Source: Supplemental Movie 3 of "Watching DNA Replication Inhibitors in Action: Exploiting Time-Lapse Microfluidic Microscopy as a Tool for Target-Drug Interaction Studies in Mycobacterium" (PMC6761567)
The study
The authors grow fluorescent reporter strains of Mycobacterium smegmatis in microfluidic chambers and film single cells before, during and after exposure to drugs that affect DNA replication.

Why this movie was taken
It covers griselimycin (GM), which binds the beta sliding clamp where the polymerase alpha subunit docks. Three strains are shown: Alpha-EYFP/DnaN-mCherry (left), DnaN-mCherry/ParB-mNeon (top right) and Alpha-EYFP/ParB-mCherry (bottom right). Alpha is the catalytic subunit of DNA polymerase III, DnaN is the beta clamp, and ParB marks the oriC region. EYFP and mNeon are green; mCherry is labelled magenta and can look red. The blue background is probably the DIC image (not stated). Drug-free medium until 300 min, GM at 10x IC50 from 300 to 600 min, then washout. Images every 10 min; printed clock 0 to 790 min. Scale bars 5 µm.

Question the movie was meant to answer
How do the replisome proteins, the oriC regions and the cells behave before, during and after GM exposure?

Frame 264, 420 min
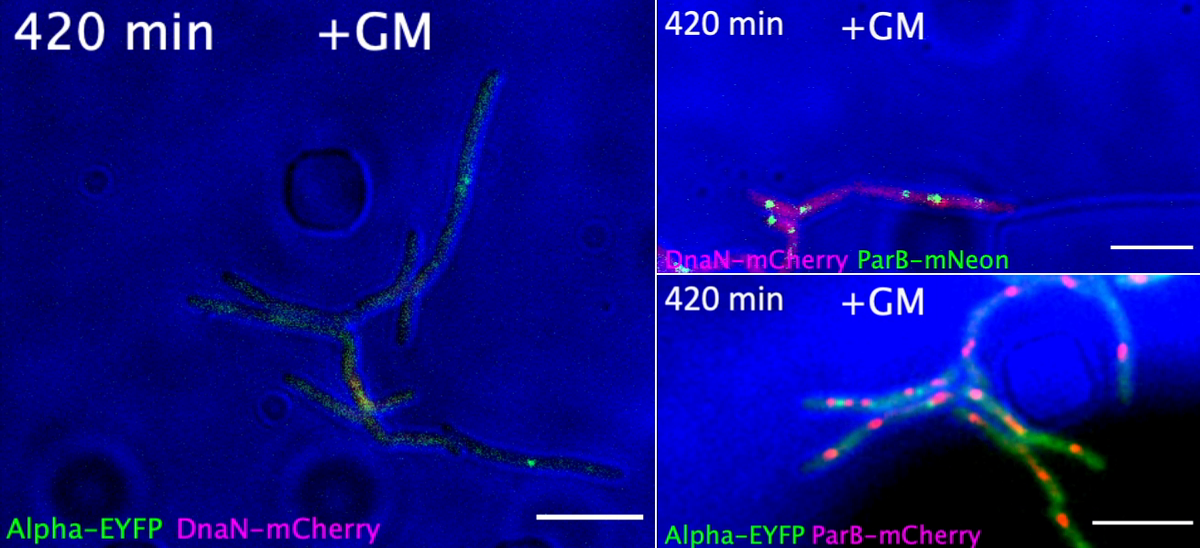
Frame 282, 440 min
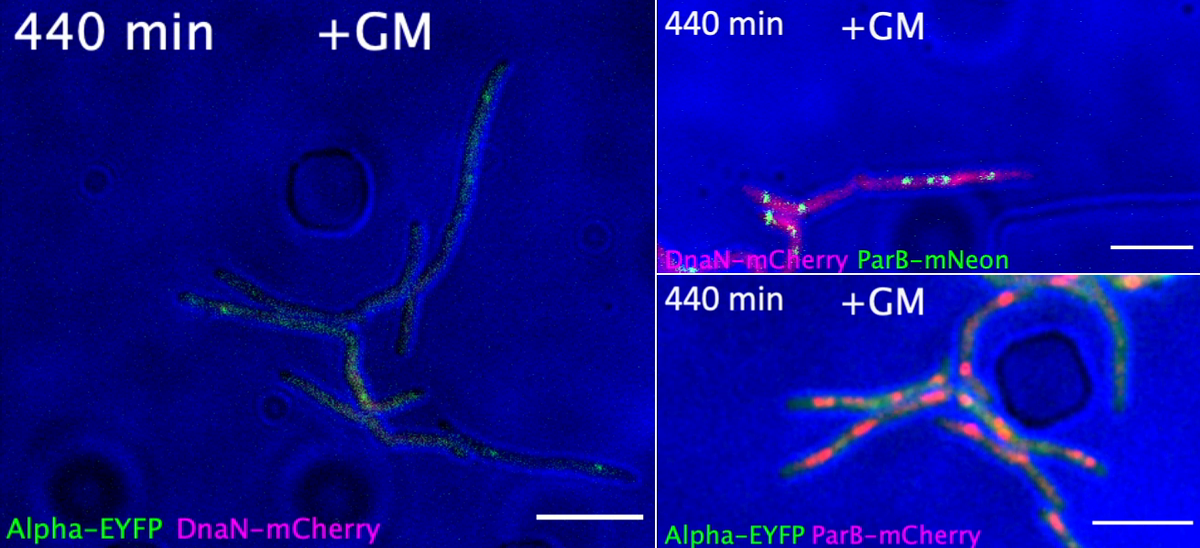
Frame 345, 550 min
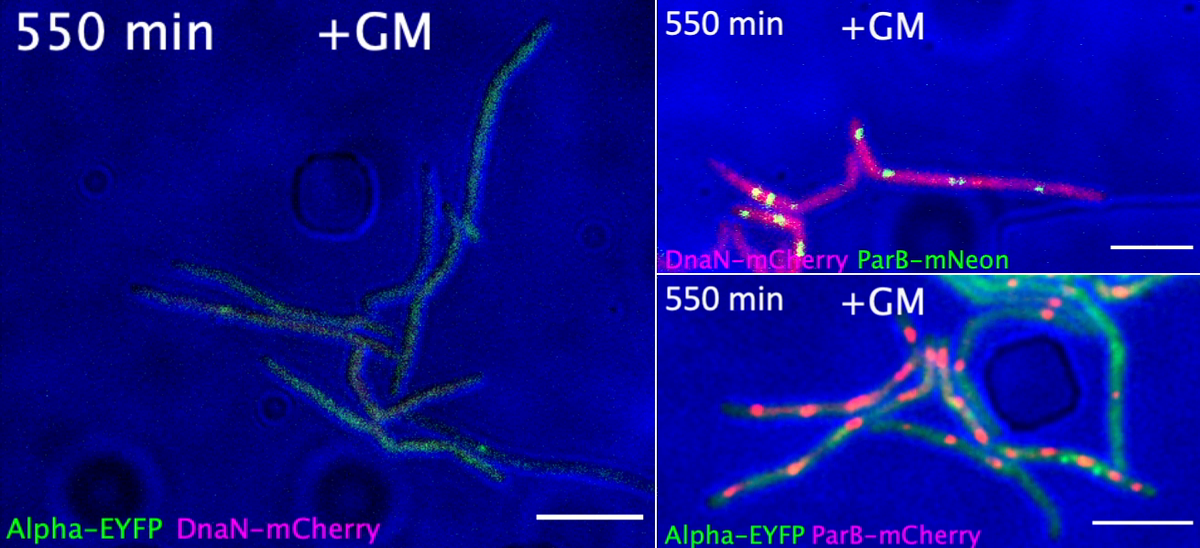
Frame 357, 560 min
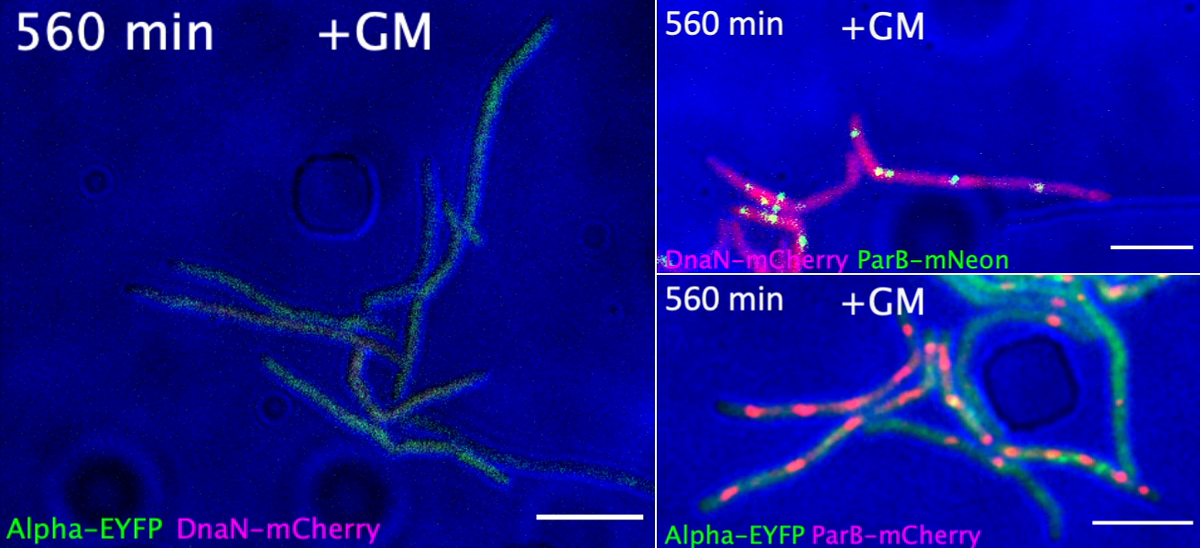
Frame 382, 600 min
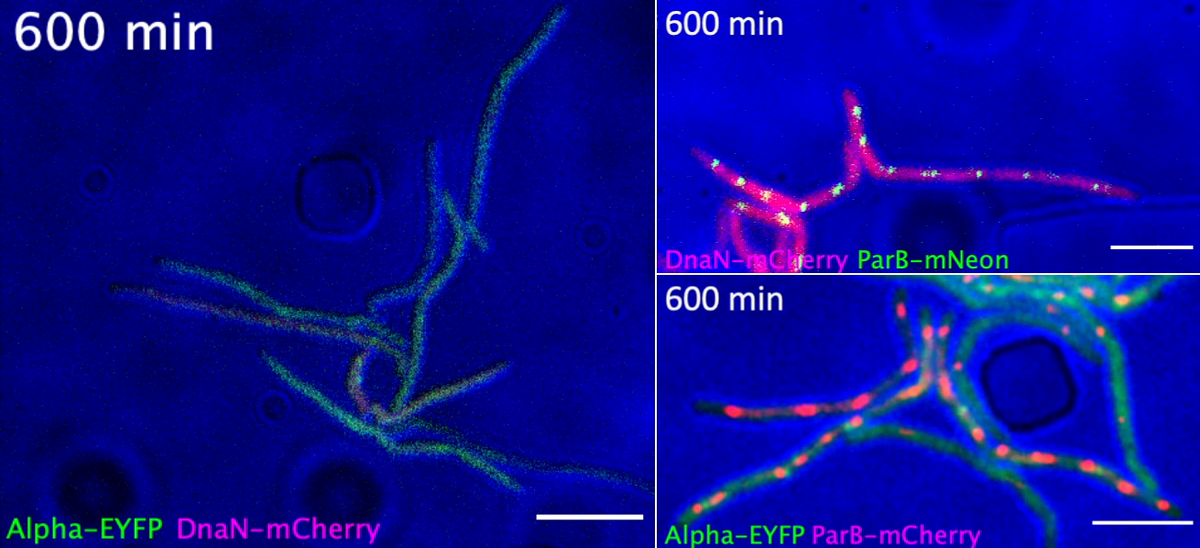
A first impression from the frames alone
Diffuse DnaN rises while clamps stay out of foci during griselimycin. Seen: diffuse DnaN brightens strongly from about 440 to 600 min with almost no foci, and stays high after washout. Release from foci alone should not raise whole-cell signal this much. Known: dnaN sits beside oriC, and griselimycin resistance in mycobacteria has been linked to amplification of a segment carrying dnaN and the origin. Inference: repeated origin-region copying in drug could raise dnaN dosage within one exposure, giving temporary extra target and possibly a first step toward that amplification. Induced expression or slower DnaN turnover would also fit. The display partly saturates.

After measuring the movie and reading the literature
Clamp protein glow rises unevenly in griselimycin
While griselimycin keeps the DNA clamp protein out of bright spots, its even glow rises in one filmed bacterial family and less consistently in two others, but part of the striking increase comes from a contrast-stretched display, and nothing filmed shows that extra copies of the gene near the replication origin cause it.

The tests that would settle the cause, dnaN copy number, transcript, and an untreated family filmed as long, cannot be run on these files. What follows concerns only what is visible.

In the DnaN/ParB family the clamp loses its foci and the even red glow rises in 3 of 3 regions between 320 and 590 min. In one traced arm displayed DnaN per micrometre goes from about 8.7k to 23-25k, mostly between 380 and 500 min, then levels off until 600. Saturation is negligible and background noise constant.

The true size is smaller or at least uncertain. The red channel is clipped so that background reads zero, which exaggerates increases. Refitting that arm's cross-sections with a hidden floor lowers the 600 min rise from 2.2-fold to about 1.4-1.6; the no-floor fit is worst. About 1.4-2-fold is a fair, model-dependent range.

Repetition is partial. In the Alpha/DnaN family, same tagged gene and drug, average red per area falls when foci dissolve in 3 of 4 regions, but the diffuse median rises in 3 of 4, and after focus loss mean red rises in 4 of 4. In the HupB/DnaN family red rises during drug in only 1 of 4 branches measurable throughout; stronger brightening comes after the labelled washout. One novobiocin panel drifts upward before drug.

Extra dnaN copies are possible but unsupported. Resolved origins in the arm go from 2 to 9 while it lengthens; origins and ParB signal per micrometre overlap before and during drug, although the 300 and 600 min endpoints alone would give a doubling. DnaN jumps before most of the increase in foci and is flat afterwards. Alpha, encoded elsewhere, also rises in 4 of 4 regions from 410 to 590 min, after an initial fall. Hidden copies inside a ParB spot cannot be excluded. My preferred account is dispersal over a clipped floor plus continued synthesis with slower growth (inference); the strong centre-region rise and the sharp step count against dilution alone, so induction stays open.

The source paper reports diffuse DnaN in all 50 cells, and Fig. 4 shows mild uncommented brightening; Fig. 5 plots no DnaN intensity. Its Discussion already joins abortive origin copying, dnaN amplification in resistant strains and a dosage argument for gyrase. Fig. 4B suggests drug took effect near 350-360 min on the movie clock, so early "washout" may still be drug (inference). The nearest other paper opened, PMC10421592, gives no DnaN level change in the passages read. What remains new is an uneven, modest rise of unknown cause.

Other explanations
1) dnaN dosage from repeated oriC copying (~0.15). Decisive test (copy number) cannot be run here. For: resolved oriC foci increase 2 to 9 in the one traced arm (300 to 600 min) and foci per µm double if only 300 (0.20) and 600 (0.41) are compared; diffuse DnaN also rises in most regions of the Alpha/DnaN family. Against: over all times foci per µm are 0.20-0.38 to 320 min and 0.22-0.41 at 400-600; ParB signal per µm 2.9-3.7k and 2.7-4.1k; DnaN jumps at 380-450 while foci go only 4 to 6, then is flat as foci go 4 to 9 (500-600); Alpha also rises. Limits: copies inside one focus are unresolved, diffuse ParB is clipped, one arm.
2) Transcriptional induction of dnaN (~0.15). For: sharp step in the traced arm and strong centre-region rise. Against: uneven between regions and families; no transcript data; no report found. 
3) Slower DnaN turnover on drug binding (~0.1). For: griselimycin raises DnaN melting temperature 3 °C in vitro (PMC10421592). Against: no turnover measured; uneven. 
4) Focus or drift alone (~0.05): unlikely, the rise continues after the 370 min jump and background is flat, but a slow drug-free drift does exist in the novobiocin movie.

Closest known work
PMC6761567 (source, opened) is nearest: same cells, diffuse DnaN, repeated oriC duplication, the dnaN-amplification link and a dosage argument for gyrase; it does not state or measure a DnaN rise. PMC10421592 (opened at griselimycin passages): mCherry-DnaN in M. smegmatis, griselimycin breaks ImuB-clamp foci and stabilises DnaN to heat; no DnaN level change in the passages read. PMC8394987 (opened at dosage passages): in pneumococcus replication stress can raise origin-proximal dosage, but the response did not follow dosage; other organism and gene. PMC10817943 (opened at resistance passages): mycoplanecins and a second self-resistance dnaN copy in the producer; not acute induction. Kling 2015 (amplification in resistant strains) seen only as cited, not opened. Left as new: only the uneven, modest rise in diffuse DnaN.

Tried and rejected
Saturation as main cause (0-1% of core pixels). Gain or medium fluorescence change (background constant). Taking the displayed 2.2-2.8x as the true fold (worst-fitting floor). My first claim that the second DnaN strain lacks the rise was too strong: regional counts show diffuse medians up in 3 of 4 and post-focus-loss means up in 4 of 4, so it was narrowed. Searches for griselimycin-induced dnaN expression or dosage gave no direct report.

